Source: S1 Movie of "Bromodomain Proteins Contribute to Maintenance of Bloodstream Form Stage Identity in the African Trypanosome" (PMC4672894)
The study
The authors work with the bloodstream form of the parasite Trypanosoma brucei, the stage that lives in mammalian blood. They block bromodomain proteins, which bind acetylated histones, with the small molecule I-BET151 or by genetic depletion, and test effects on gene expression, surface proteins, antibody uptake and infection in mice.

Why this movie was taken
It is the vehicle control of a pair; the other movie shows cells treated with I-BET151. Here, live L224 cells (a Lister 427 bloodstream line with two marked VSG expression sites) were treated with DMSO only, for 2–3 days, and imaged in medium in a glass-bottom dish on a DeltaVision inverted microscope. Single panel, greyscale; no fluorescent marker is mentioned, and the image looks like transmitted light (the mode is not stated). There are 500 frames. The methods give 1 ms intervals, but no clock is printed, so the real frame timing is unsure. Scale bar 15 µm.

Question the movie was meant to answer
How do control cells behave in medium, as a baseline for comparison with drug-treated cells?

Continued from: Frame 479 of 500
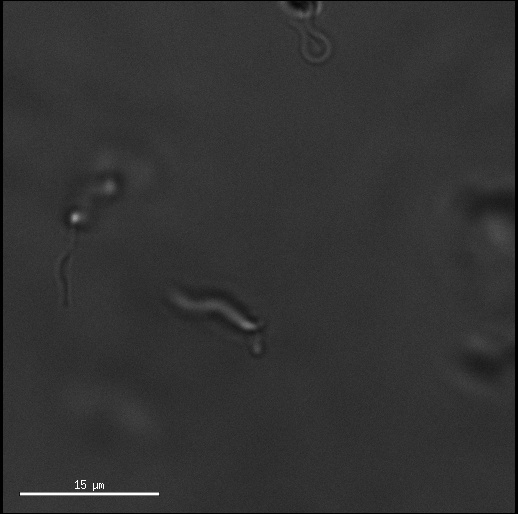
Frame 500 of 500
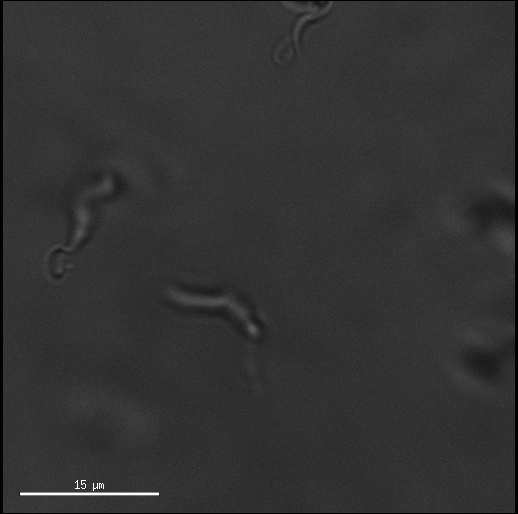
The parasites end the movie still launching tip-started strokes. The neighbour shows this best: its bright spot lengthens into a thick, continuous body from frame 486, probably as it tilts into focus. That supports a single cell with a thick posterior, and its thin anterior bends progressively from a shallow arc into a nearly closed hook by 497–500.

The central parasite flattens its posterior bends by 489. A same-sense corner then lies about 7 µm from the blunt end, where one lay at 10 µm before. It probably travelled posteriorly, though part of it was end-on. A faint anterior filament reappears beyond it, confirming it was out of focus, while the blunt end moves under 1 µm.

The upper-edge cell opens its loop by 483, swings its tip across and curls another by 500. Loops near 448, 473 and 500 partly revive its 20–27-frame rhythm.

As a baseline, DMSO-treated cells beat vigorously in three dimensions. No single interval showed clear travel, but the central cell's blunt end now lies about 10 µm from where it began, mostly in the initially anterior direction, and its visible body has shifted about 5 µm. Slow forward swimming with turning is therefore likely for this cell. The neighbour mainly reorients.

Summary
Each trypanosome is driven by its attached flagellum. Dynein, known from other work to power the beat, would bend the flagellum and body together, usually from the thin anterior tip toward the blunt posterior. The movie supports this direction: in the central cell a bend moves tip-to-base by frame 64, again at 117–127, and most clearly around 335–353, from about 11 to 6–7 µm from the blunt end. Bends then flatten posteriorly (353–367, 467–489). Between frames 388 and 448 bends mostly open in place, and a train moves again at 448–467.

The upper-edge cell repeatedly hooks and uncurls its tip. The neighbour folds into a hairpin (clear by 344–353) and crosses over itself. From about 401 its turn shifts toward the thin end, from about 8 to nearly 13 µm from the thick end, and the fold opens at that end from about 464.

No single interval shows clear travel, but the small shifts add up. From frame 1 to 500 the central cell's blunt end shifts about 10 µm, and its visible body shifts about 5 µm, mostly in the initially anterior direction while turning. Slow forward swimming is therefore likely, with folding and tilting contributing. The whole record nominally lasts 0.5 s.

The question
Partly answered. Control parasites remain highly motile after 2–3 days in DMSO: they bend in three dimensions, mostly by tip-to-base waves (frames 117–127, 335–353, 448–467), and change orientation. The central cell shows a modest net shift (frames 1, 210, 353, 500). At 1 ms per frame this is about 10 µm/s for the body and 20 µm/s for the blunt end. In other work, cultured cells averaged about 6 µm/s and reached about 21 µm/s in medium, and only about a quarter swam persistently (PMC3499580), so beating with little travel is usual there. The neighbour reorients with little net displacement, so a shift of the whole field does not explain the central cell's movement; local flow is not excluded.

In the paired I-BET151 movie the readable central cell reshapes far more slowly per frame: its image stays about 0.9 correlated over 10 frames, against about 0.4–0.5 for the two mid-field control cells here. That fits reduced beating, but with so few cells and no printed clock in this movie it is only suggestive.

Only three control cells are readable, one of them cropped. Timing is also uncertain: the central cell's cycle would be roughly 7–8 Hz at 1 ms and the other two about 30–50 Hz, against 18 Hz for steady swimmers elsewhere. Swimming speed and beat frequency are not established. The control movie alone shows nothing about I-BET151, VSG or antibody uptake.

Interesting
1. The neighbour appears to swap its ends. Its slender end points one way at frame 210 and roughly the opposite way by 500, after its hairpin turn moves toward the thin end (401–464), against the usual wave direction. Base-to-tip beats elsewhere fold the flagellum back and reorient the cell (PMC3499580), so this could be a tumble driven by beat reversal, or passive unfolding. I am moderately sure of the reorientation and less sure of its cause, since tilting hides parts of the cell. Fast volumetric imaging with a flagellar marker would test it.

2. Bend travel looks intermittent: about 0.2–0.3 µm per frame near 335–353, almost none at 388–448, then movement again. The flagellum may alternate between propagating and releasing bends, perhaps through changes in dynein regulation. I have low to moderate confidence, because out-of-plane bending could mimic pauses. Three-dimensional curvature maps with verified timestamps would test it, followed by dynein-regulator knockdown.

3. Bends flatten as they reach the posterior of the central cell, as in other work where the cell body damps the wave (PMC3499580). The thicker body and microtubule corset may resist bending, or the wave may weaken. I am fairly sure of the flattening but not its cause. Curvature could be compared with local body thickness and measured stiffness, including in cells with altered corset proteins.

